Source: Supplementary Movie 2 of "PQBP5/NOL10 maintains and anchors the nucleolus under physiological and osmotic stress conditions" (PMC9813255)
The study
The authors examine the molecular shape of PQBP5, a protein that binds polyglutamine sequences, where it sits in the nucleolus, and how it and other nucleolar proteins behave under stress.

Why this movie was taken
It is part of the basic description of the purified protein. There are no cells. His-tagged human PQBP5 made in E. coli was placed on mica and scanned in liquid (20 mM Tris-HCl, pH 7.5) by high-speed atomic force microscopy in tapping mode. The protein preparation also carried RNA from the bacteria, and this movie is one of two showing a field with RNA. Nothing is fluorescently labelled: the image is surface topography in a dark-to-orange-to-yellow scale, where brighter normally means higher, so protein and RNA are not told apart by colour. Single panel, 80 by 64 pixels, 351 frames. The frame interval, scale and height range are not given for this file; the authors scored images taken at 1 s intervals.

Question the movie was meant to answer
What shape does a single PQBP5 molecule have, does that shape change over time, and how is the molecule placed relative to RNA in the field?

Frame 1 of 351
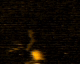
A single purified PQBP5/NOL10 molecule is probably resting on mica beside a strand of bacterial RNA, with no cell, nucleolus or partner proteins around it. In cells, NOL10 is a nucleolar protein, and its yeast relative Enp2 works in the machinery that assembles the small ribosomal subunit, where its core is a beta-propeller [PMC9160021]. A propeller core followed by a more flexible, charged C-terminal part would let the protein hold a stable centre while flexible segments search for partners, including RNA; the movie tests whether the shape of one molecule changes and how it sits relative to RNA.

At the start, the likely folded core forms one tall, compact body, rendered wider than it is by the AFM tip. It lies at the border of the scanned field, and low material beyond it is cut off there, so a flexible part may be out of view. A much lower, thin, bent strand ends close to the body, without a clearly resolved junction. Its length and uniform low height suit RNA adsorbed flat on the mica. In the companion RNA recording a strand of similar length and height lies still while the protein moves away from it, which also suits RNA, although height alone cannot settle its identity. Short broken streaks on the far side of the strand's near end may be a loosely held chain or a passing molecule moving between scan lines. Contact here shows proximity at most, not binding.

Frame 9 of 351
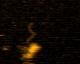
The protein body is not holding one fixed outline: from a compact block it broadens, becomes ragged on one flank, and now lies obliquely, with a smaller, lower lobe continuous with it on the side away from the strand. A flexible segment spreading out from a stable core is the simplest cause. Low material already lay beyond the body at the field edge, so part of the same molecule has probably come into view as the field drifted. A second molecule or RNA in contact is possible but less likely, because in the companion recording without any strand one PQBP5 core carries a lobe of this kind.

The thin strand keeps its length and main bend while its far end kinks slightly, as expected of a polymer, probably RNA, held on mica at many points. Strand and body shift together, which is mostly stage drift, so their continued closeness does not prove binding.

The broken streaks now appear on either side and well away from the body. That weakens my idea of a chain near the strand's end and favours loosely adsorbed molecules or mobile tails, moving faster than the scan can resolve.

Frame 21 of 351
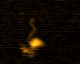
The protein now looks like a stable folded core with a smaller, mobile part tethered to it. The core stays a tall, compact body, while the lower material keeps rearranging: it fans out beside the strand's near end, gathers into a distinct lobe on the far side of the core, swings directly opposite the strand, then loosens into the present ragged patch. It never leaves the core's immediate surroundings, whereas stray streaks elsewhere appear and vanish. A small domain or the charged C-terminal region on a flexible linker would probably move this way, driven by thermal motion and brief sticking to mica; a loosely bound second molecule or RNA remains possible.

This corrects my earlier reading of the body: most of its outline change comes from the attached part, not from reshaping of the core.

The strand, probably RNA, keeps its bends. Its near end alternately touches the core and lies slightly apart, so stable binding is still not shown.

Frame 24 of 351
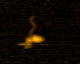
The protein's mobile part has swung around the core and gathered beside it, at the near end of the probable RNA strand. It first sits as a separate lobe with no steady bridge to the core, then a thin arm or loop reaches sideways. Now a lower lobe adjoins the core and trails away from the strand. Such quick rearrangement, with streaks where material moves between scan lines, suits a small domain on a flexible linker, diffusing and briefly sticking to mica.

The tall body itself stretches obliquely, then into a wide, sharply cut block, before becoming compact again, so my claim that the core hardly changes was too firm. The mobile part may have lain against it, or the core may have rocked or slid mid-scan; unfolding is unlikely given the rapid recovery.

The strand keeps its bends but now seems to run into the lower lobe rather than the core. The flexible part may be touching RNA, or some of this lobe may be the RNA's own loose end; one frame cannot separate these.

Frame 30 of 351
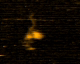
The protein now resolves into three parts: the tall core, a smaller lobe that stays beside it through the whole interval, and a low, mobile extension trailing from that lobe away from the strand. The extension ends in a small lump that is drawn out farthest mid-interval, then swings across to lie beyond the core, and is now nearer again. This looks like a lump on a flexible tether pivoting about the lobe. Its broken outline suggests that it moves between scan lines, probably by thermal motion with brief sticking to mica.

This refines my single mobile part: the lobe holds its place, and mainly the material beyond it moves. The lobe could be a subdomain packed against the core, with a disordered segment continuing outward. A second molecule, or RNA running past the protein with a loose end, is not excluded.

The probable RNA keeps its bends, but low material intermittently widens its near end, filling the angle between lobe and core. That makes contact more plausible, though binding remains unproven.

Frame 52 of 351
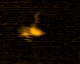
The protein's two tall parts are behaving like domains that close up and separate, so my claim that the smaller lobe holds its place was wrong. Core and lobe first merge into one wide block, then part for one scan into a pair of nearly equal height, turn into an upright stack blurred by motion within the scan, close into one compact wedge, and now lie as a core with a lower, ragged lobe. Domains joined by a flexible linker and rocking on mica would do this. Two loosely associated molecules could look the same, but the strand-free companion recording also shows one particle forming and losing such a pair, and dumbbell shapes with two folded ends on a disordered linker are common in high-speed AFM of other proteins [PMC9776203].

The lump-tipped extension swings out sideways, then opposite the strand, where it reaches the field border, and finally draws in close to the lobe. It reverses direction and never escapes, as expected of thermal motion on a tether.

The probable RNA also straightens and rebends, so it is less firmly held than I thought. Its near end nevertheless stays at or close to the turning body. The extension moves far more than the strand does, so it is probably a protein chain rather than a continuation of the RNA.

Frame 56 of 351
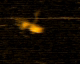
The protein's smaller lobe swings well away from the core and is recaptured, which is best explained by a flexible tether. The lobe first leaves the core's side, and only broken streaks fan out beside the strand, so it is probably moving faster than the scan can follow. It then settles as a lump at its farthest reach, joined to the core by a low, patchy bridge, before returning beside the core. Now it lies obliquely on the strand's side, linked by a short neck, with loose material beyond it.

The core stays tall and compact while the lobe is away, so earlier stretching of the body probably came largely from the lobe lying against it. A second molecule diffusing freely would be less likely to return so quickly.

The tether leaves the core's flank not far from the strand's base, and on the lobe's return low material arcs from there around it. This nearness could suggest that RNA forms part of the tether, but PQBP5 in the companion recording without a strand carries a lump on the same kind of low, patchy bridge, so a disordered protein segment is the better explanation.

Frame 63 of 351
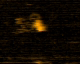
The protein's mobile part detaches from the core's side and is then recaptured, leaving a second, smaller lump still ranging outside. At first the core sits alone and compact while the lobe lies away from it, then shifts toward the strand's side amid fast-moving streaks. Next the body gains a second tall part, passes through a cluttered cluster, and becomes a stacked pair of nearly equal height. The outer lump remains visible at the far side, now reduced to broken patches. The simplest reading is that the lobe docks onto the core while the flexible extension keeps searching; a splitting core or a second molecule would look similar.

When the lobe is away, a low arc runs from it to the strand's base without clearly touching the core. The flexible protein chain may be lying over or touching the RNA there; that the arc itself is RNA is less likely, since the protein makes such arcs in the companion recording with no strand. The strand bends, wavers and now appears curled into a small loop against the body, so it is largely free of the mica at its outer end, and my first picture of RNA held at many points was wrong. Its base follows the pair, so the two remain close as both shift.

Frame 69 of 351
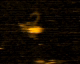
The protein's second tall part swings about a quarter turn around the core, from the strand's base to the core's flank, alternating between a drawn-out arm and a compact lobe. The stacked pair first closes into a wedge. A curved arm then reaches from the compact core and, with low material below, encloses a gap. One frame later this part is a lobe as tall as the core, then a tapering arm, and now both form one wide block. A small domain docking and undocking on a flexible linker would do this; fast motion within a scan could also smear a lobe into an arm.

The outer lump shifts every frame, stays within reach, and is now lost in low material on two sides of the body, so the three-part shape is intermittent.

The probable RNA keeps its hook while the protein rearranges, so I overstated its freedom from mica. More of its stem shows, probably because the lobe uncovered it. Low material repeatedly joins its base to the mobile part, favouring contact there rather than with the core alone.

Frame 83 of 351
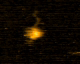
The protein's lobe is now mostly docked against the core, so the two often read as one compact body. The lobe starts as a separate lump by the strand's base, merges with the body, reaches out once as a thin sideways arm, shows again as a lower shoulder on the core's flank, then joins an upright block. Just before the end it comes loose: streaks fan across the strand's base while the core sits alone, and one scan later the core again has a broad, ragged, streaked flank. Docking is therefore reversible within a single scan. Low material beyond the core repeatedly fans out away from the strand and shrinks back, mostly without a distinct outer lump, as a disordered tail might.

A loose clump, probably another molecule, comes near mid-interval and is gone soon after. Unlike it, the lobe keeps returning, which favours a tether.

The probable RNA uncurls early and stays extended while wavering, so its hook was temporary. Its base stays at the body through these rearrangements. That fits attachment, but mica alone could keep both in place: in the companion RNA recording a similar strand holds its position after the protein has left.

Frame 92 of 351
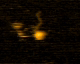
The protein's lobe undocks from the core and ranges outward on what is probably a flexible tether, so the docking I described was temporary. It first breaks into streaks beside and across the lower strand, spreads as a lower patch separate from the core, then draws out into an arm and a more distant lump. Next the lobe is not resolved, probably lifted off the mica or moving too fast, leaving a thin, low branch from the strand's base. Now a lump lies at far reach, with a smaller patch and a one-line streak toward the core; these could be two segments or one lobe caught repeatedly as it moves.

The core stays compact, so much of its earlier breadth was the docked lobe. The probable RNA's base stays at the core's edge while the lobe roams, so its place does not depend on the mobile part being there. The branch is about as thin and low as the strand, but it vanishes and reforms between scans while the strand persists. An extended, disordered protein linker leaving near the strand's base fits this better than RNA continuing past the core, and the protein shows such a linker in the companion recording without a strand.

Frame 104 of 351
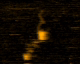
The protein's tethered part swings around the core from beside the strand's base to the side opposite the strand. It starts as a fan on the strand's side, breaks into streaks, and gathers into a lump-tipped arm on the flank, where it reaches its farthest point of this interval, more than two core widths out. It then turns beyond the core, appears as a broken vertical trail and as a thin, bent chain, draws in toward the flank, and now ends in a compact lump well away from the core, joined to it by broken, low material. A disordered linker moving between scan lines would look like this. Something appears at the field edge opposite the strand shortly before, but the arm already carried a lump at its tip, so a newly captured molecule is unlikely.

The chain no longer leaves near the strand's base, which weakens my earlier attachment point. The linker may leave from the core's underside and emerge on whichever side it is pulled.

The body lengthens and briefly shows two stacked parts while low material ranges outside, then reads as one block. Two packed subdomains, or the lobe redocked while a separate tail roams, could explain this, though a scan-line dropout might exaggerate the cleft. The probable RNA keeps its bends and its base contact.

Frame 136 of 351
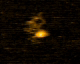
The protein's tethered part moves from opposite the strand to the strand's side and begins to meet the probable RNA. A long, bent chain opposite the strand first draws in to a lobe against the core's underside, which then shifts to the flank. The chain next spreads along the strand as a broken ladder for a few scans, returns to the flank as a lump on a thin bridge, and reaches out as a long arm well clear of the strand. It then gathers as a lump beside the strand's middle. It never escapes, as expected of thermal motion on a long, flexible linker.

Now the chain is a loose, low tangle enclosing a gap against the strand's stem. Because the chain has come to the strand twice and has condensed beside it, real contact away from the strand's base is plausible, though overlap cannot be excluded.

The core becomes abruptly taller for four scans, starting while the chain is still extended beyond it, then settles slightly higher than before. The strand's height does not change, so this belongs to the particle: the core may have tipped, or the second tall part may have packed on top of it. Low material also persists on its far side while the arm roams, hinting at a second flexible segment or RNA passing under the core.

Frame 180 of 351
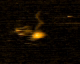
The protein's mobile part repeatedly opens into a chain and gathers back into a lump, and keeps returning to the probable RNA. For the first few scans it lies along the strand, with a lump that rises to the strand's outer end. It breaks into streaks, then swings out sideways and trails obliquely away from the strand. It comes back, condenses into a lump on a thin bridge, and again travels up the strand to its outer end before spreading along the stem as loops and a tangle for several scans. Now it has swung back out sideways as an open, streaked loop. A chain that collapses and re-extends, carrying or transiently forming a compact lump, fits better than a single rigid lobe.

The visits last several scans and happen at different points along the strand, which suggests weak, repeated contact rather than one chance overlap; yet the chain is confined near the strand by its tether, so some meetings are expected anyway. The strand keeps its shape as the chain clears, so contact does not remodel it.

The core is taller through much of the second half, both when the lump is far from it and when it lies on the strand, so a folded-over lobe cannot explain that height; tipping or another segment, such as the low material opposite, might.

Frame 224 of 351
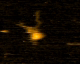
The protein's mobile part swings from the probable RNA strand's side to the core's opposite side and back, changing between dispersed and condensed forms on the way. A lump first ranges beside the strand, then crosses the flank and spends most of the interval opposite the strand, as streaks, a chain, a broad patch and a compact lobe. It then stretches out straight away from the strand, and a large lump appears at the end of a thin, continuous chain that reaches the field border. This is the protein's own far end, not a passing molecule: over successive scans the lump stays on the chain and follows it back in. The chain next spreads sideways as an open mesh, and now gathers at the strand's base with a thin arm reaching outward. A disordered chain collapsing and re-extending by thermal motion, with brief sticking to mica, would explain this.

The core lengthens briefly, then recovers, perhaps as the chain packs against it. The strand keeps its place and bends while the mobile part is away on the far side, so its hold does not depend on the mobile part's position. Faint material opposite the arm again hints at a second flexible segment, or RNA passing under the core.

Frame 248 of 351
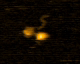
The protein's mobile part sweeps obliquely away from the strand and back, then slows and gathers into a compact lobe that lasts. It first reaches out from the core as a low chain with a lump at its far end. Next it swings obliquely away from the strand as a streaked patch, draws in, and crosses to the strand's side, still too fast to resolve. It then sits against the core's flank as a broad lobe and stays there scan after scan, now standing slightly apart, rounded and lower than the core, with only a faint bridge.

This long-lived lobe means I dismissed a compact domain too readily: a small domain moving between scan lines could look dispersed. A disordered chain that has collapsed for a while is the alternative. Coiled RNA is unlikely, because in the companion recording without a strand the same protein also gathers a rounded lobe beside its core for several scans.

The core lengthens once while the chain is out and otherwise stays compact, so the shape change lies mainly in the tethered part. Faint material opposite the strand persists while the lobe is elsewhere, supporting a second flexible segment or RNA under the core. The probable RNA's outer end bends over, while its base now points into the gap between core and lobe, leaving its attachment ambiguous.

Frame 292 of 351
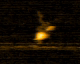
The protein's compact lobe settles against the probable RNA strand's base for many scans, then opens out and crosses the strand. The rounded lobe first draws out into a rod joined to the core, swings along the flank and frays, and docks briefly into one body. It then holds a place between the core's flank and the strand's base for about fifteen scans, its longest stay in one place so far. It finally frays into streaks, spreads along the strand as an open chain, and appears on the other flank, all within about four scans. The crossing therefore goes over or along the strand. On the new side a smaller lump rides on a thin chain that leaves the strand near its lower bend, and it now sits on a web of low material. A small domain on a disordered chain, or a chain that condenses for a time, would account for both forms.

The long stay at the strand's base and the passage along it make contact between chain and RNA more plausible, though docking to the core could also hold the lobe there. The strand's stem and bend stay recognisable beside the chain, but its base is now hidden in the web.

Low material opposite the strand keeps changing shape but persists during these swings, so a second flexible segment, or RNA passing under the core, remains possible. The core blurs briefly, then regains its compact form.

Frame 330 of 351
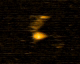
The protein's mobile part ranges along the probable RNA strand, collapses toward the core, then reaches out again to the strand's far end. Its lump first hangs off the flank near the strand's base, then moves up the strand, sitting at its middle or outer end in scan after scan, with the rest of the chain forming a side branch, a loop or a broken ladder between lump and core. It next spreads to the other flank as a loose web, then gathers as a low cap on the core for about ten scans. One scan before the end the cap condenses into a lobe beside the core, and now a web covers most of the strand's path, with a bright, flattened lump at its outer end. The lump is therefore the chain's own, not a new arrival.

Meeting the strand at several places, over many scans and more often than before, makes weak, repeated contact more plausible than overlap alone. In some scans chain continues past the lump, so the meeting point need not be the chain's tip. A disordered chain carrying or forming a compact lump would do this.

The core stays compact, while the strand holds its stem until the web hides it. Low material opposite the strand flickers throughout, whether the chain is extended or drawn in, so it gives no clear evidence for or against a second flexible segment.

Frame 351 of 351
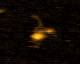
The protein's mobile part stays with the probable RNA strand for several more scans, then releases it and swings across its base and back. The web first breaks into streaks, forms a loop around the strand with a lump at its outer end, and passes to one flank as two lumps linked to the strand like a ladder. It next swings clear as a sideways chain with a lump at its far end, crosses the strand's base, and now reaches out on the other flank as a short arm, still lump-tipped. Contact along the strand is thus prolonged but reversible. A lump that keeps reappearing on the chain suits a small domain, or a part of the chain that condenses, on a disordered linker.

The strand re-emerges with its bend and base near the core, so it was covered rather than remodelled; only its outer end flexes. Low material opposite it comes and goes from scan to scan, so a second flexible segment stays uncertain.

The core stays compact to the end, so this particle's shape changes mainly through its flexible parts. Strand and core have stayed close throughout, but mica could hold each separately, as it does a similar strand in the companion RNA recording once the protein has gone; closeness alone does not show that the core binds RNA.

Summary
The particle, probably one PQBP5 molecule, behaves as a compact core carrying a tethered part that thermal motion keeps rearranging on mica. Without cells or a fuel such as ATP, no active process is needed. Times are frame numbers, because the interval is not given. At frame 1 the core sits at the field border beside a thin, low strand, probably RNA; a smaller lobe is visible by frame 9 and a lump-tipped extension by 27–30. Until about 70 the lobe is sometimes as tall as the core and parts from and rejoins it (41, 62–63). It is mostly docked by 83 and ranges outward by 92–104. The core becomes abruptly taller at 113–116 and stays slightly taller than before. The mobile part then meets the strand repeatedly (121–123, 134–142, 167–177), spends 187–215 opposite it with its lump-tipped chain once reaching the field border (211), and rests as a compact lobe on the flank (241–258) and at the strand's base (263–277). It crosses the strand at 278–281, then lies along it in many frames between 299 and 339, and ends at 351 as a lump-tipped arm. The strand flexes but stays close to the core.

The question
The movie answers this partly. The particle has a compact core with at least one mobile, tethered part, and its outline clearly changes: lobed at 52, nearly one body at 83, an extended chain at 211, a rounded lobe at 248 and a lump-tipped arm at 351. The companion recording without a strand shows the same core, chain and lump with a similar reach, so the mobile part is most probably protein: a disordered chain that carries, or transiently forms, a compact lump. Such dumbbell shapes are known for other proteins in high-speed AFM [PMC9776203]. The core lies at the strand's near end throughout, while the mobile part visits the strand's length repeatedly and leaves again (136, 169, 304, 330, 337). The authors describe contact with RNA through a globule formed transiently in the middle of the chain; the lump seen on the strand fits this, but topography shows neither binding nor which residues are involved. One particle cannot establish a typical shape.

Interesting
1. The chain condenses into a lump and opens again, and the lump often sits on the strand (138, 169, 304, 313, 337). This could be a weak RNA contact that favours the compact form. Confidence is moderate for repeated contact and low for cause: lumps also form without a strand, and a tethered chain must meet a nearby strand sometimes. Counting visits against mirrored, empty positions in many particles, adding RNase, and imaging C-terminal truncations would test it.

2. The second tall part pairs with the core early (9–67) but rarely later, while the core jumps in height at 113–116 with the strand unchanged, then stays slightly taller. The part might have packed onto the core, or the core might have tipped. Confidence is low. Calibrated height and volume from several particles, with truncated proteins, would separate these.

3. The strand keeps its place beside the core while the mobile part roams. The core may hold RNA, but a similar strand in the companion RNA recording stays put after the protein has gone, so mica alone could do it. Faint material opposite the strand (136, 224, 254, 351) is stronger here than in the strand-free recording and might be RNA passing under the core or a second flexible segment. Confidence is low; RNA of defined length added to RNA-free protein, and binding assays on separate domains, would help.

